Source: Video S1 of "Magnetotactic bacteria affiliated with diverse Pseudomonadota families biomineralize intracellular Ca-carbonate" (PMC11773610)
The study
The authors collect bacteria from the sediments and water column of a permanently stratified crater lake, concentrate magnetotactic cells (cells that carry magnetic crystals and swim along magnetic field lines) with a magnet, and study cells with bright, refractive granules by microscopy, chemical analysis and genome sequencing.

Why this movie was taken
It is part of the first light microscope description of the sediment populations. It shows a live, unstained, mixed environmental cell pellet, magnetically concentrated from shore sediment. The paper says such pellets were observed in a hanging drop, with a bar magnet beside the slide whose polarity can be switched. There are no fluorescent markers; in this study's phase contrast images, large refractive granules look yellowish. Single panel; the field of view differs between the first and last frames. Field direction, exact optics, frame interval, playback speed and scale are not given.

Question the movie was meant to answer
What do the magnetically collected cells look like, and how do they move and distribute themselves in the drop?

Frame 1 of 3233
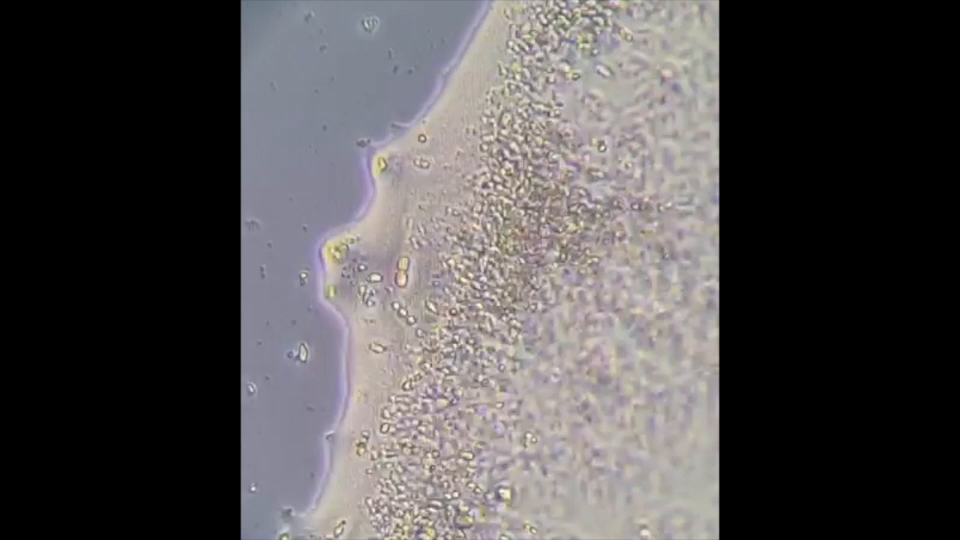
The drop holds a mixed community of magnetotactic bacteria, along with whatever the magnet carried over from the shore sediment. In magnetotactic bacteria generally, a chain of magnetosomes (membrane-wrapped magnetite or greigite crystals) turns the cell passively along the field, while flagella provide the thrust. Oxygen or redox sensing usually sets the swimming direction, helping cells find low-oxygen layers. A magnet beside the drop, with switchable polarity, can therefore test which cells swim toward or away from its edge.

Right now the population is crowded into a thick band that follows the drop's margin but mostly stops short of it, leaving a sparsely occupied strip beside the air-water interface. Magnetically guided swimming probably built this crowd; the gap could reflect avoidance of oxygen, but a thinning drop edge or passive packing would look similar. One frame cannot separate these, or show who is swimming.

The members differ: many are short ovoids or rods with bright, refractive interiors, consistent with granule-rich cells, though brightness does not identify the granule's chemistry. A much larger, yellowish two-part body near the margin could be a dividing cell, a pair or a non-magnetic microbe. Farther inside, cells blur, probably because they lie at other depths.

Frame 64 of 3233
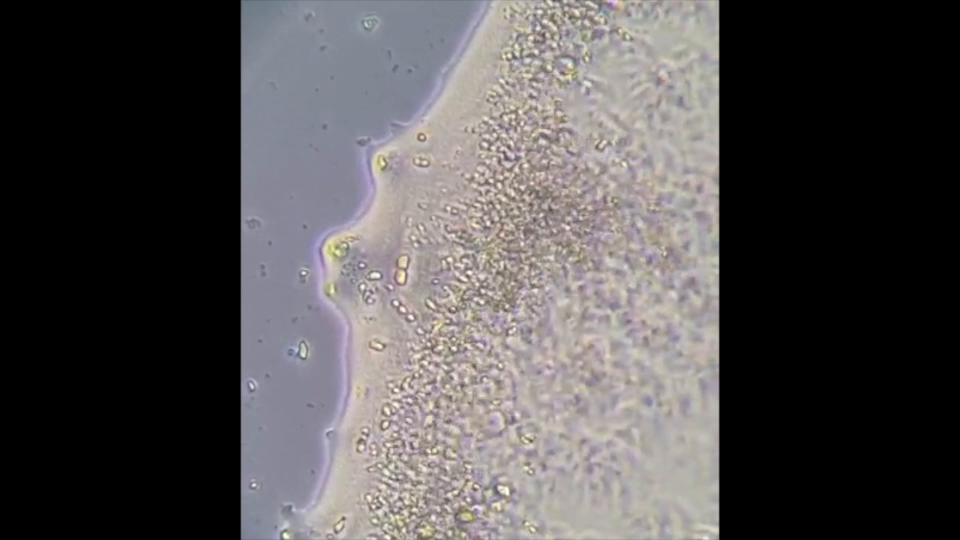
The swarm holds its place while the members of its core keep changing position, so the band looks like a dynamic accumulation rather than a settled deposit. Its outer limit and the sparse strip beside the air-water interface barely move, and the outermost cells mostly keep their places. Deeper in the crowd, cells rearrange from one moment to the next, and individual bright cells leave or enter view. That is what you would expect if magnetically aligned cells keep swimming and pile up behind a front row that does not advance. Whether oxygen, drop depth or crowding sets that limit is still open.

On the inner side, a thin file of cells trailing from the densest part toward the drop's interior breaks up, leaving a blunter, fine-grained cluster. These may be late arrivals joining the crowd, but cells leaving or changing depth would look similar.

In the strip, the large two-part body and a short row of three ovoid cells stay put. They are probably non-motile or stuck, and they give no sign of strong flow there, though attached cells would resist it.

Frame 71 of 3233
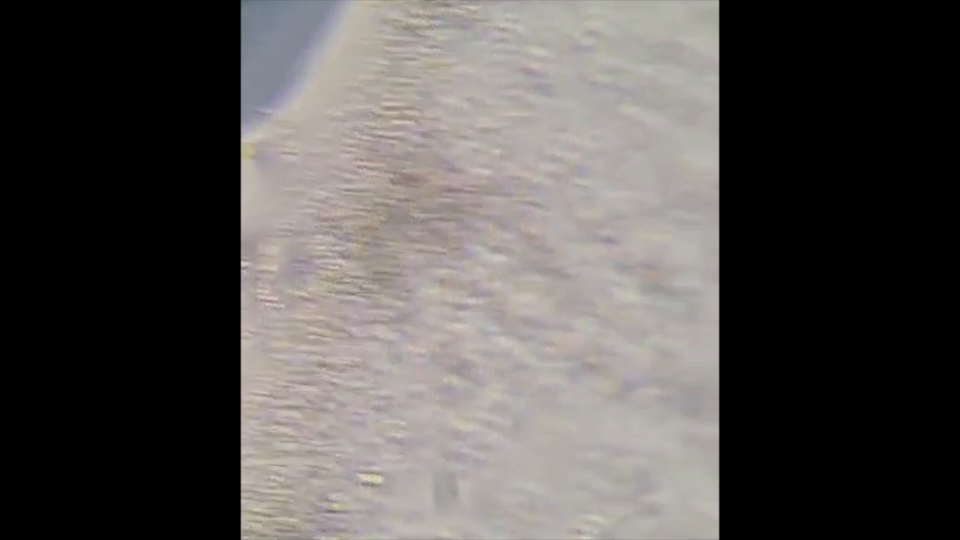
The swarm shows no detectable reorganisation here. The observer shifts the view about a quarter of a field toward the drop's interior, and that shift smears the cells into parallel streaks. Immobile bodies by the air-water interface are drawn out in the same direction, so the streaks are not evidence of synchronized swimming or of cells turning together along a new field. The densest part of the band keeps roughly its former distance from the margin, so the accumulation is still in place. Individual swimming cannot be followed through the blur.

The newly exposed interior looks paler and holds fewer distinguishable cells, which fits a population concentrated near the edge. That would be expected if magnetically guided cells have swum toward this side and left the interior depleted. However, the drop is probably deeper there, so out-of-focus cells could be undercounted. Nothing here helps decide whether oxygen, drop depth or crowding holds the band back from the interface.

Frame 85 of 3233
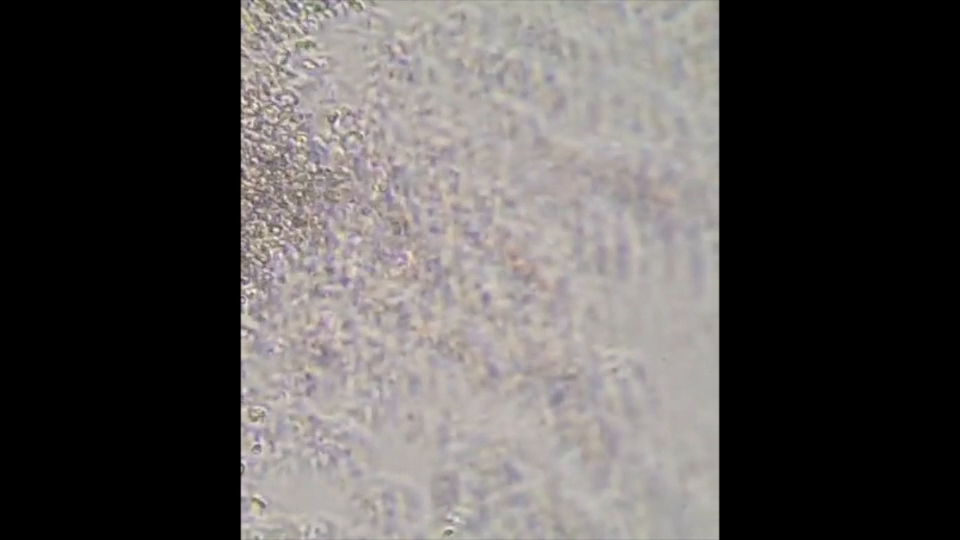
The accumulation persists and is now seen from its inner side. As the view moves farther into the drop and comes to rest, the streaks resolve back into separate cells, confirming that they came from the shift. The densest crowd of small rounded and ovoid cells grades inward into looser clusters, with a nearly empty pocket beside it and clearer liquid farther in. This ragged, patchy flank contrasts with the smoother outer limit. Cells probably arrive here in groups or from different depths, while something restrains them on the air side, though uneven drop shape could contribute.

The interior is less depleted than the previous note suggested: many blurred cells lie inward of the crowd, probably at other depths, so focus had hidden part of the population. Their faint vertical striping is not reliable evidence of magnetic alignment, because blur and compression could create it. With the view only just settled, no collective reversal or migration can be identified.

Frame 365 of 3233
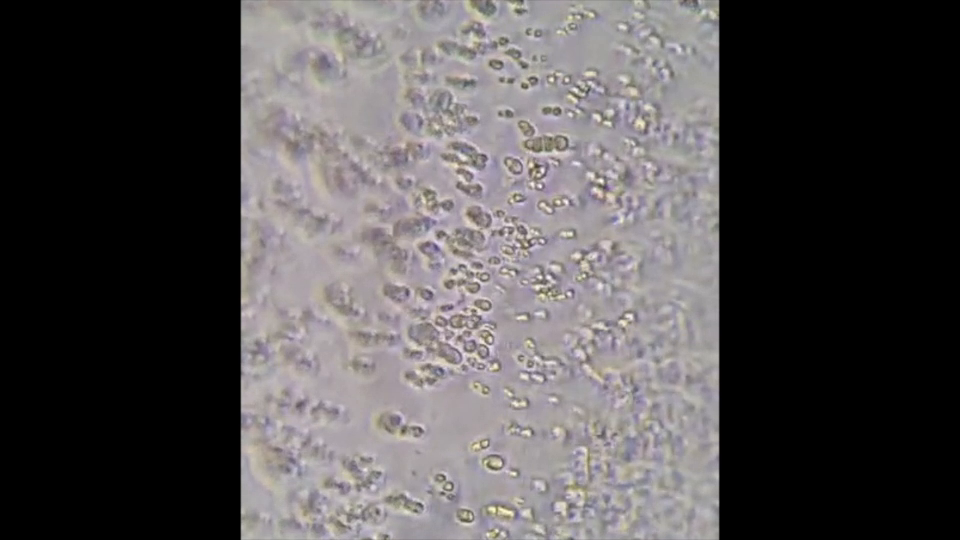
The cells here are probably spread over a sloping surface rather than scattered through the liquid. As focus is swept and the view moves farther inward, a strip of sharp cells travels across the population, with darker blurred cells on its margin side and brighter ones inward. In a hanging drop, the likeliest slope is the curved air-water surface, where cells could swim or settle. If so, oxygen avoidance alone cannot explain the distribution, although some of these cells may be inert.

This corrects the earlier suggestion of inward groups at assorted depths: the changing crowd mainly reflects focus, not migration.

The resolved community includes small ovoids, many two-lobed bodies, larger ovoids and a short segmented filament. Two bright lobes could be a dividing pair or one cell holding two granules. Many elongated bodies lie crosswise, roughly toward the margin, which is consistent with magnetic alignment and weakens the vertical striping seen before. Sustained swimming cannot be judged here.

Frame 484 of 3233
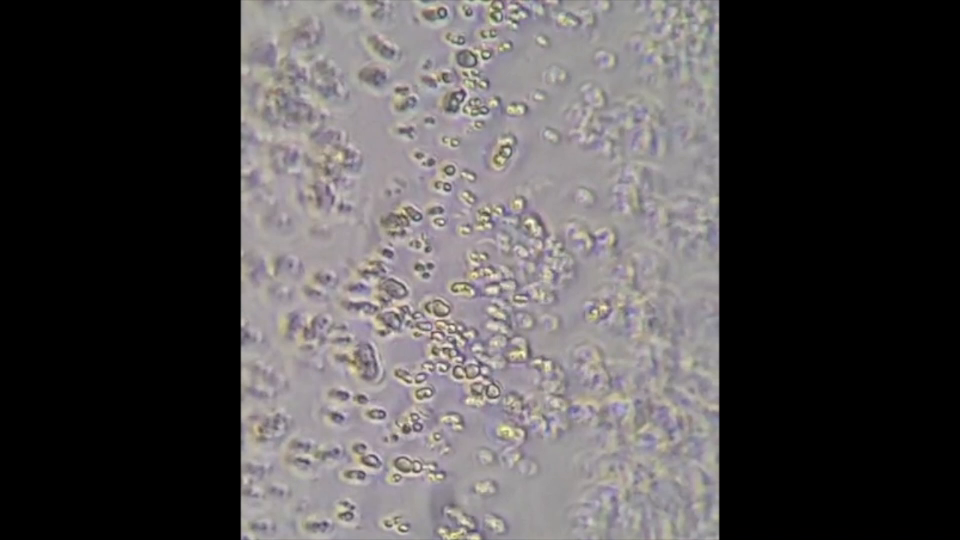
Many cells in this newly viewed patch stay in place on the sloping layer and none cruises through the liquid, but the patch is not immobile. Once the view has moved, apparently farther inward, and focus is restored, several larger bodies and small groups keep nearly the same arrangement. Among them, a dark pair of elongated cells turns, and small cells in nearby rows shift, some by about their own length. They go in different directions past neighbours that stay still, so neither flow nor the moving view can explain this. Weak swimming against the surface, jostling by neighbours or Brownian motion could.

Dark blurred cells again lie on the margin side of the sharp strip and bright ones inward, so the slope extends beyond the earlier patch, as expected for the curved air-water surface. The still bodies may be trapped or settled there, or magnetically steered cells may be swimming against it without advancing.

Many small two-lobed bodies lie roughly crosswise, but several larger bodies point steeply across that direction. Any magnetic alignment may therefore apply to part of the community, while the larger bodies could be non-magnetic, stuck or crowded out of line. The streaking and loss of detail between patches came from view and focus changes, so they show no collective turn or migration.

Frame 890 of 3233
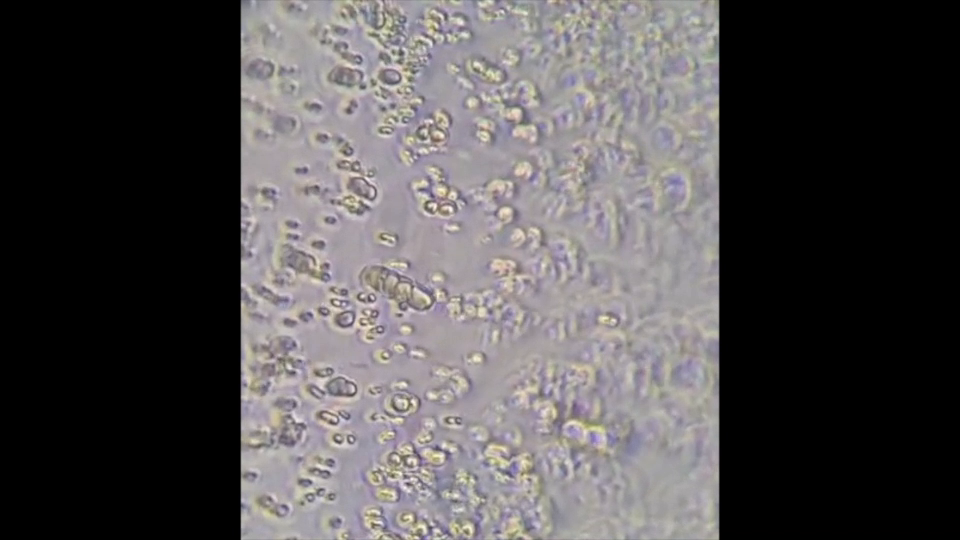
The layer holds a patchy, very mixed community whose members, including some of the largest, creep independently with no common stream. The view passes to new patches and then settles, and a strip of sharp cells sweeps back toward the margin. Once in focus, a large segmented body slides toward the margin and somewhat along it by about a fifth of its length, keeping its tilt. A bulky grey body on the layer nearby slides the opposite way, inward, by about half its own length. A two-lobed body between them and small ovoids stay put, so neither drift nor a view shift explains these moves. Slow swimming or gliding along the surface is plausible, and pushing by neighbours is possible. Small cells around them also shift and turn.

One two-lobed body looks sharp well inward of the strip, so it probably lies off the layer, perhaps in the liquid. Several larger bodies here lie crosswise or slanted, so the steep orientations in the earlier patch may have been local and do not mark large bodies as non-magnetic.

The segmented body could be one giant granule-packed cell, a short chain of dividing cells or a non-magnetic filament. In other Lake Pavin work, magnetotactic cocci carry large polyphosphate inclusions and magnetotactic rods carry amorphous calcium carbonate granules (PMC8786505), so the small paired lobes need not be dividing cells.

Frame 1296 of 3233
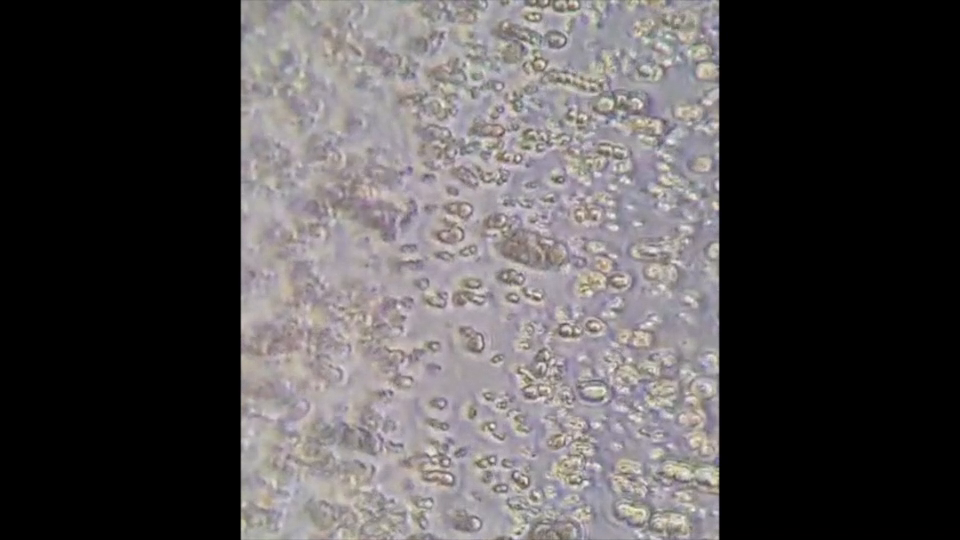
Some members of the layer are actively moving while staying in one place. With no view change large enough to explain it, a slender beaded rod swings its tilt up and down repeatedly, with a slightly arched or wavy outline in between. A curved or helical cell turning about its long axis would look like this, which suggests a motile cell whose motor turns it without carrying it forward, though rocking by neighbours remains possible. A large multi-lobed body just beside it keeps its tilt.

The layer continues into new patches as a crowded, very mixed community, with no sign of a collective turn, stream or retreat. Small cells shift in various directions. Cells are plentiful here, but the view keeps moving to other parts of the drop, so this crowding reflects patchiness and not new arrivals or growth. Blurred dark cells still lie on the margin side and bright ones inward, so the slope persists.

Many elongated bodies of very different sizes lie roughly crosswise, which fits magnetic alignment or contact with the slope, but the axis is loosely shared and a few smaller bodies lie steeply across it. The beads could be a row of granules in one cell or a chain of small cells. A bulky, grainy body nearby is probably a granule-packed giant cell, a protist or an aggregate.

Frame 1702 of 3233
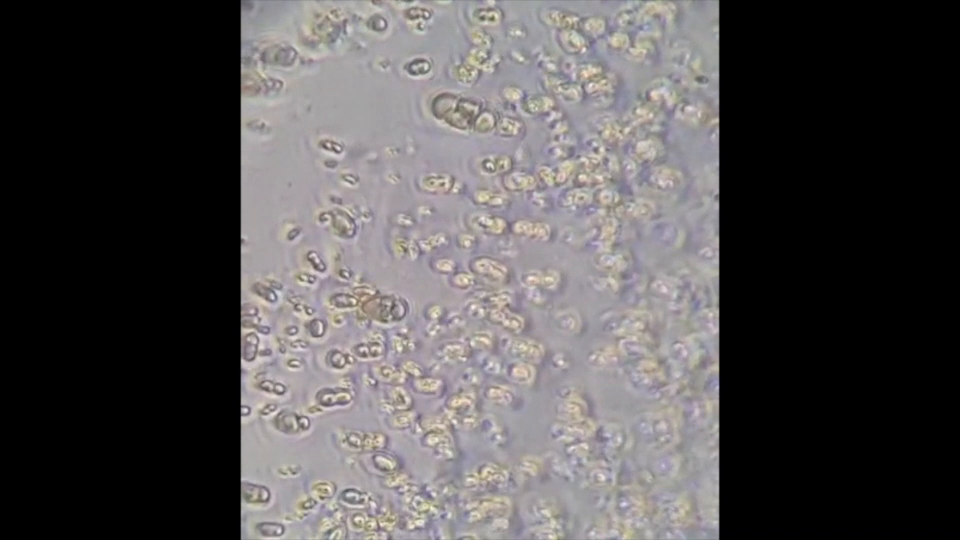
The layer looks thinner where the view finally settles, and many members read as single cells packed with inclusions. Before that, in a crowded patch, cells of all sizes jostle and turn: a bean-shaped body steepens and then shows two lobes, and a large compartmented body swings toward level, while small cells shift in both directions across the layer. This is local, uncoordinated motion, from weak swimming, contact or both. In the last patch the cells are quieter, so activity differs from place to place.

The view settles beside a nearly bare clearing on the margin side. Cells grow denser inward, so occupancy is uneven, but the moving view means no retreat from the clearing was seen. Local depletion, drop shape or clumping could leave such a gap.

Several sharp ovoids enclose two bright lobes within one smooth outline. This favours paired granules inside one cell over dividing pairs, although late division is not excluded. Both polyphosphate and calcium carbonate inclusions are known in this lake's magnetotactic bacteria (PMC8786505), and the chemistry is unseen here.

A large compartmented body beside the clearing keeps its place and crosswise tilt, so it is probably held on the layer. Many inner cells share that axis, but several near the margin side lie steeply: those cells may be stuck, non-magnetic or turned by neighbours.

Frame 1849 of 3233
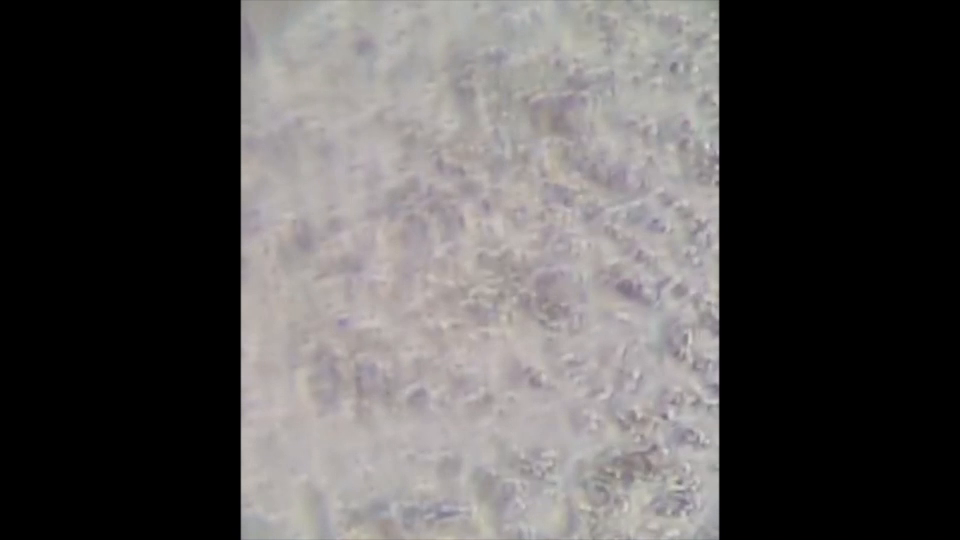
The community shows no collective response here, although its members keep shifting individually. The apparent loss of cells at the end comes from a focus change, not from dispersal or lysis. The view passes over several more patches and briefly resolves crowded ovoids, two-lobed cells and larger compartmented bodies, then most of them blur into dark shadows. Only cells on the inner side remain partly resolved. That is the order expected if the cells still lie on a sloping layer, probably the curved air-water surface, with focus now matching its inward part.

In the later patch, which stays in focus for a short while, some cells turn or slip by up to about their own length in different directions, while larger bodies and several ovoids beside them barely move. Jostling, Brownian motion or weak swimming on the surface could do this, and no cell travels far enough to show guided swimming.

In one patch, ovoids lie both crosswise and steeply; in the later one, many share a crosswise, tilted axis. Alignment therefore varies locally, which tempers the earlier case for a shared magnetic axis: crowding, surface contact or non-magnetic members could all disturb it. The parallel streaks between patches follow the moving view and show neither swimming nor a turn.

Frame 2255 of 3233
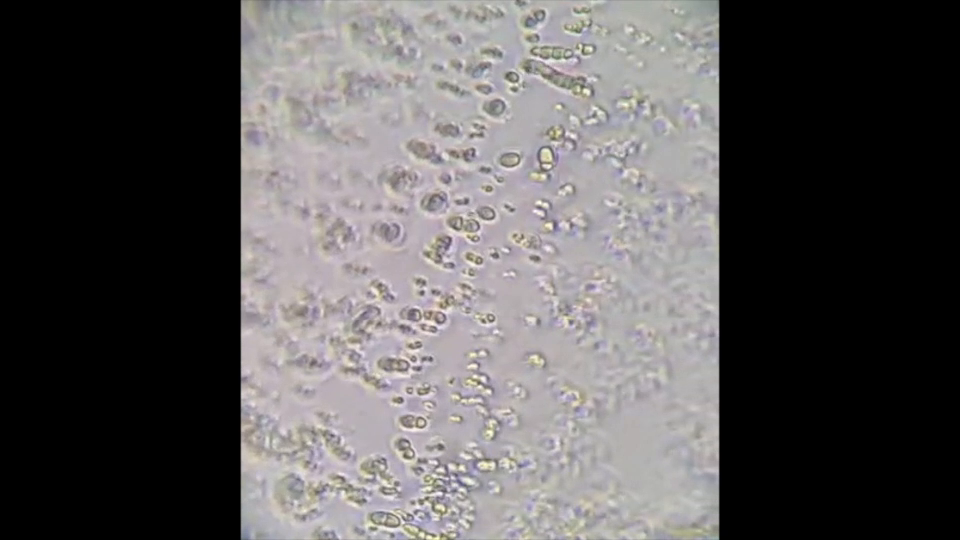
The layer still holds a crowded, mixed community in which the largest body stays fixed while smaller cells shift around it. The restored detail comes from refocusing, not from cells returning. While the view lingers on one patch, a giant body with a row of compartments keeps its place and tilt. Small cells beside it regroup, and others slip by a fraction of their length to about one length. The giant body is probably resting, trapped or pressing against the surface, and the small cells are loosely held, moved by weak swimming, jostling or Brownian motion.

In the last patch, the strip of sharp cells runs obliquely, as a curved air-water surface would produce. Cells on its margin side look dark and those inward look bright, so refractive brightness partly reports depth and cannot by itself count granule-rich cells. Within the strip, however, several ovoids enclose two unequal bodies in one outline, favouring inclusions over equal division, though neither is proven.

Most elongated cells and two segmented filaments lie crosswise or slanted, but one bright, granule-filled ovoid stands steeply among them. Magnetic alignment remains plausible but incomplete, and no collective turn is visible.

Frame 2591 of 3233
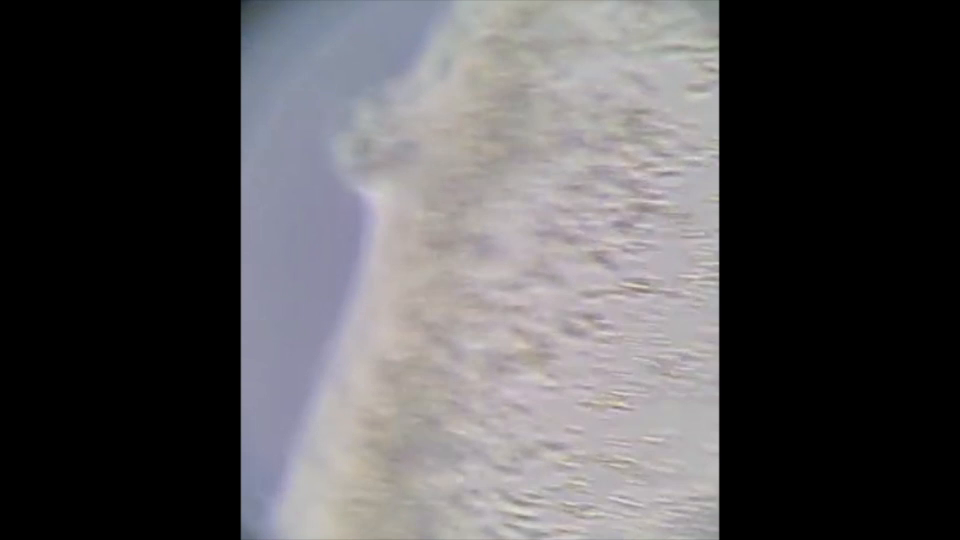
The accumulation still borders the drop's margin late in the movie, so this population has not abandoned the edge, although a brief return to it cannot show whether cells gathered or left meanwhile. As the view swings back, the interface reappears with a narrow pale strip beside it, then a dense, brownish zone of unresolved cells that thins inward. Blur hides the strip's true occupancy, so it neither confirms nor rules out oxygen avoidance. A lump bulging from the edge is probably aggregated cells or sediment pinned there. The crosswise streaks follow the moving view and do not show synchronized swimming.

Before this, an inner patch stays in focus long enough to show that the layer's cells move individually. A bulky elongated body rocks between a slanted and a level posture again and again without leaving its place, as a cell turning or pushing against the surface might. Small bright cells around a clear pocket slide past one another, so the ring changes its members' order while the pocket stays open. A two-lobed cell nearby hardly moves, which excludes drift. The pocket could hold a transparent body or be a local gap. No collective turn or migration is visible.

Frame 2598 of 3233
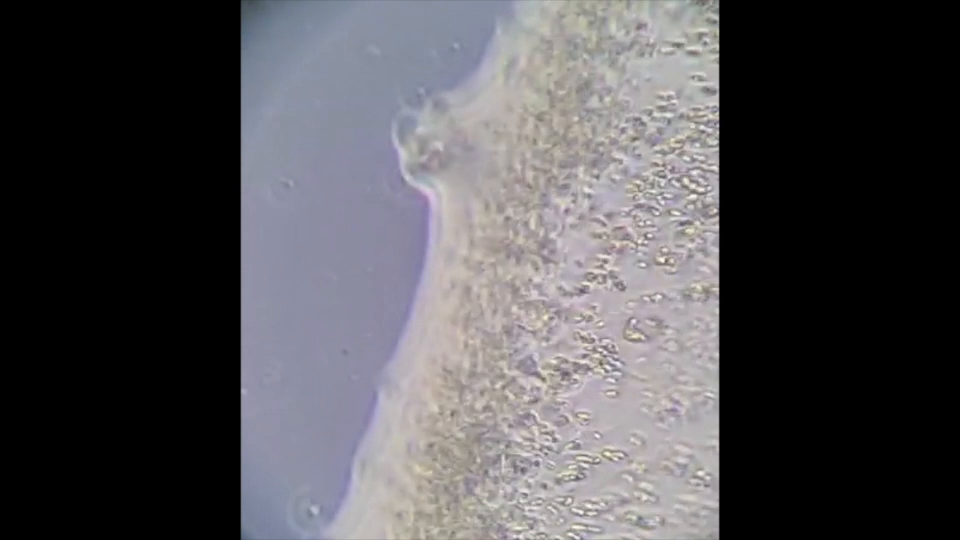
The margin crowd is still in place and now reads as a graded accumulation, with a pale strip beside the air-water interface, then a dense, fine-grained belt, then looser clusters of bright ovoids. The interface, its lump and the belt all shift together as the view settles, so the restored detail comes from steadier focus, not migration. The strip stays nearly featureless beside a sharper interface, which makes the gap seen at the start more believable. Oxygen avoidance, a thin drop edge and residual blur remain possible causes.

The inner ovoids mostly lie crosswise with a similar tilt, especially lower in the view, as expected if magnetosome chains turn them along one field. In the belt, many cells seem to run along the margin, probably because crowding or the edge turns them, though blur and overlap could mimic this. The belt's finer grain may mean smaller cells or merely stacking at other depths.

The lump resolves into refractive bodies within a bulge of the interface, supporting a trapped aggregate. Individual swimming cannot be judged.

